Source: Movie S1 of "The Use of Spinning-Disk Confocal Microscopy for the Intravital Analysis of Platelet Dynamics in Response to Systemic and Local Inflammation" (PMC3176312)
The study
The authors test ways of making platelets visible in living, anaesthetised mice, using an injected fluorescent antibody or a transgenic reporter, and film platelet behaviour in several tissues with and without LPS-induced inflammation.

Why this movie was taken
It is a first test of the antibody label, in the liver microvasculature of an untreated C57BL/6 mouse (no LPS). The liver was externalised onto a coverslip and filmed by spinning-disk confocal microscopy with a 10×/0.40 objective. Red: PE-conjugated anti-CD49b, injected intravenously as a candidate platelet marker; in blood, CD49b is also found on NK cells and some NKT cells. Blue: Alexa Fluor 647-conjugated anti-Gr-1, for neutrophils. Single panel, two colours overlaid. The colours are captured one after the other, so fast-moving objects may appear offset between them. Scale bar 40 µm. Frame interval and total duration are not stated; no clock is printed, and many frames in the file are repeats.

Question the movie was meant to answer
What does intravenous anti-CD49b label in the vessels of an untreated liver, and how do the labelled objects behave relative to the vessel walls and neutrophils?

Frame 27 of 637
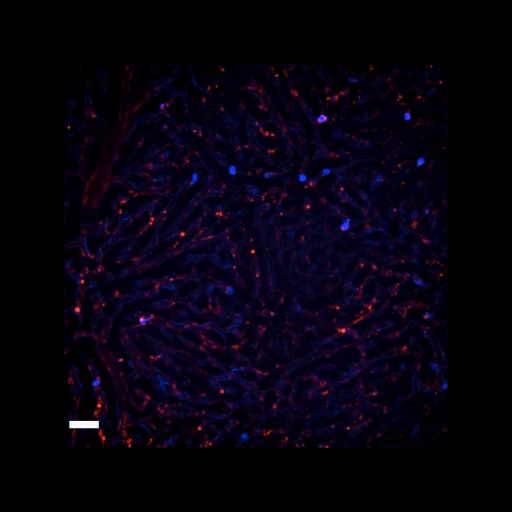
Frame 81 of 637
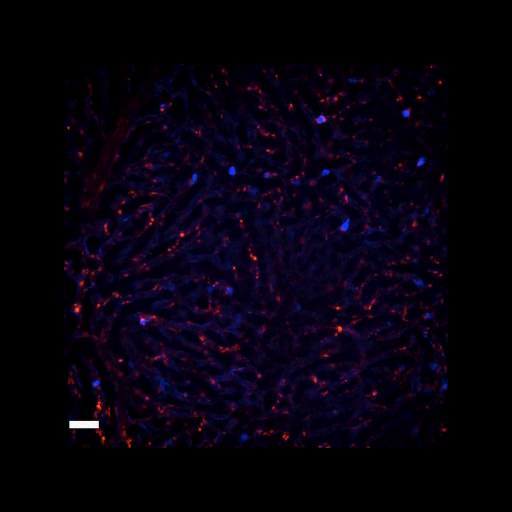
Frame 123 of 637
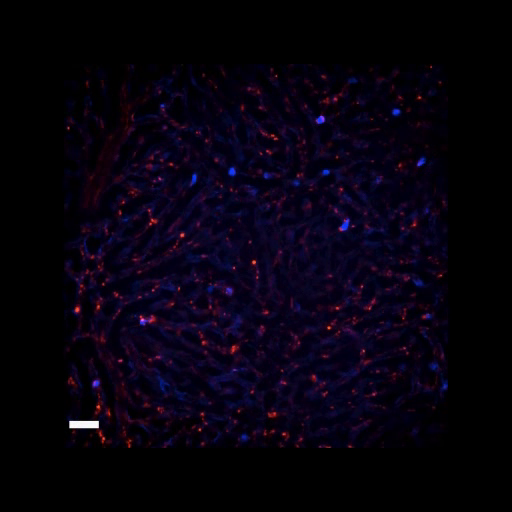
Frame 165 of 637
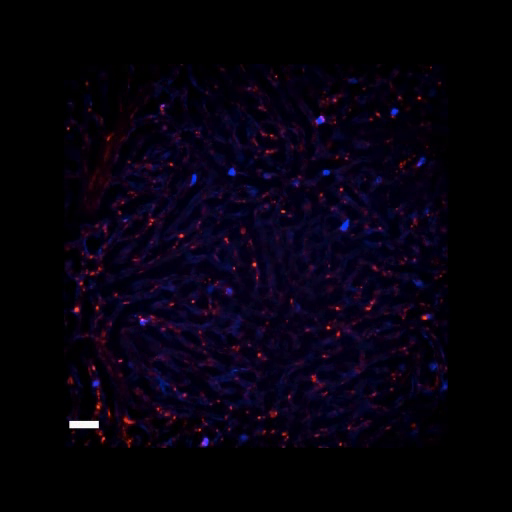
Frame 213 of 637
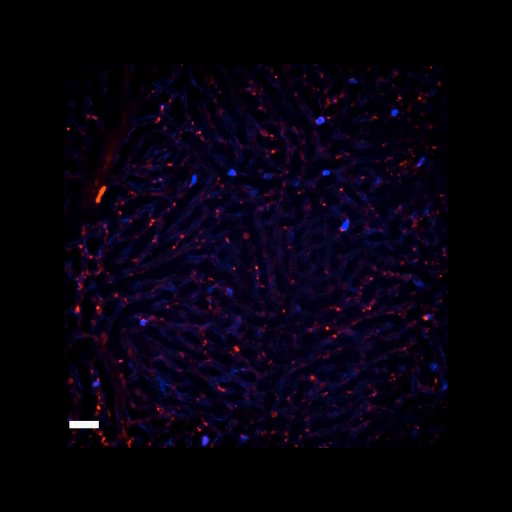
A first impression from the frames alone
A small punctum and a cell-sized object creep one way at nearly the same rate in one channel. From the notes' measurements, the punctum covers about 36 µm in 306 frames and the round object about 42 µm in 300 frames, so roughly 0.12 and 0.14 µm per file frame, in the same direction. Objects of different size and probably different identity would not be expected to share a speed if one rolls as a platelet and the other crawls as a lymphocyte. Inference: the channel itself may set the pace, through very slow or partly blocked flow, or slow displacement along a Kupffer or endothelial surface. Alternatively both are crawling cells and the punctum is a small or partly in-focus one. This weakens the reading of the round object as autonomously patrolling.

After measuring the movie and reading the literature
Two slow creepers share direction, not clearly pace
In one liver capillary a bright platelet-like dot and a larger round cell creep the same way at roughly similar speeds, but their speeds differ and were not seen to vary together, so this single pair gives no support to slow flow setting one pace for both.

What could not be tested comes first: there is no flow tracer and no frame interval for this movie, the short-lived dots could not be given a direction, and everything rests on one pair in one movie.

The reader saw a small bright dot and a larger round object creep one way in one liver sinusoid at nearly the same rate, and suggested that slow flow in the channel sets the pace. The creeping is real. After repeated images were collapsed and about 2 px of drift removed, the dot travels 37 µm and the round object follows in the same direction. Only 20 of 341 long-lived dots in the field move more than 6 px, a lower bound.

Nearly the same rate is too strong. In their 28 shared frames the dot moves 0.39 and the round object 0.50 px per frame; the difference excludes zero in 4 of 4 tracker settings and persists when disturbed frames are left out. Their short-term speeds show no positive correlation. A strongly shared pace should have been detected, a weak one might not. Platelet-like signal on the round cell disturbs its track around f235-f247.

Evidence against a flow-limited channel is modest. One other dot in the lumen is immobile. One-frame dots appear between the creepers (7) and just beyond the dot (3), against none on side lines. But only 3 of the 7 are clean single-frame events, an earlier count found no excess further downstream, many dots linger, and a side branch could supply the lower three. The reader's refutation criterion, repeated fast passage of both, is therefore only partly met.

I favour two separately adhering objects, each moving by its own wall contacts, at about 55%. That mechanism is inferred. The round object resembles the NK cell of Figure S2; crawling and dragging cannot be separated. At the 2.3 s step of other movies in the paper both would move about 15-22 µm/min, within published monocyte patrolling speeds. The observation therefore does not weaken or prove autonomous patrolling.

The kind of behaviour is partly in the paper: Figure 3C counts untreated-liver platelets present for 30 s or more but not stationary, and the Discussion says platelets appear to probe or patrol the endothelium. Slow sinusoidal crawling is known for iNKT cells. What is left is one pair of measured speeds. Other movies hold single slow movers, but the pair was not sought there. The result is ordinary and scores low.

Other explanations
1. Slow or partly blocked flow sets a common pace: about 15%. For: same direction, similar speed, nearly constant gap, no proven downstream exit of dots. Against: unequal, uncorrelated speeds, 1 immobile dot, 3 clean one-frame dots between the creepers. Not excluded.

2. Both are dragged along the same wall or Kupffer surface while flow passes: about 18%. For: slow, one-way motion and dots beside them. Against: speed difference. Kupffer cells are not labelled, so untestable here.

3. Both are crawling cells, the punctum a small or partly focused one: about 9%. Against: the punctum is compact, bright and blur-limited. At the 2.3 s step printed for other movies both would go about 15-22 µm/min, within the 12-36 µm/min given for patrolling monocytes, so speed does not exclude it. At 0.5-1 s they would go about 34-85 µm/min.

4. Drift, focus or display artefact: about 3%. Drift is about 2 px against about 26 px net travel, and nearby dots stay.

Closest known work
Nearest, opened: PMC3176312 (source). Same: untreated liver, platelets present at least 30 s but not stationary (Figure 3C), round CD49b+ NK cells. Different: no speed, no comparison of a platelet and a cell in one lumen. What remains new is only the measured speed pair, n = 1.

PMC7527534 (opened passages): iNKT cells crawl slowly in sinusoids without directional bias; DX5+ NK cells are described as passing transiently, and whether liver-resident NK cells patrol is unclear. No platelets paired with cells.

PMC5585239 (opened passages): iNKT cells crawl randomly; T, B and NK cells are said not to patrol sinusoids like them.

PMC5742122 (opened passages): patrolling monocytes at about 12 and 36 µm/min and criteria against rolling; other cell type and mostly other beds.

PMC1550823 (abstract opening only): platelet and leukocyte rolling and sticking in septic rat liver.

PMC1073691 could not be opened.

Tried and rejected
Repeats were collapsed and drift measured. The first one-frame dot count used nearby offset lines, some of which ran into other vessels (-6 and +14 px); it showed no downstream excess over them. The later count was normalised to length with perpendicular offsets, then each dot was checked in adjacent frames, which removed 4 of 7 as clean passers. A looser count of 29 dots in 18 frames between the creepers includes lingering dots and was not used. The direction of passers could not be resolved. Following the punctum after the neutrophil arrived was abandoned because the signals merge. Frame interval: consecutive S8 images appear to match the 2.3 s panels of Figure S6, but S8 has three colours, so this is not transferred to S1. The whole-field search missed the dim round cell and is only a lower bound.

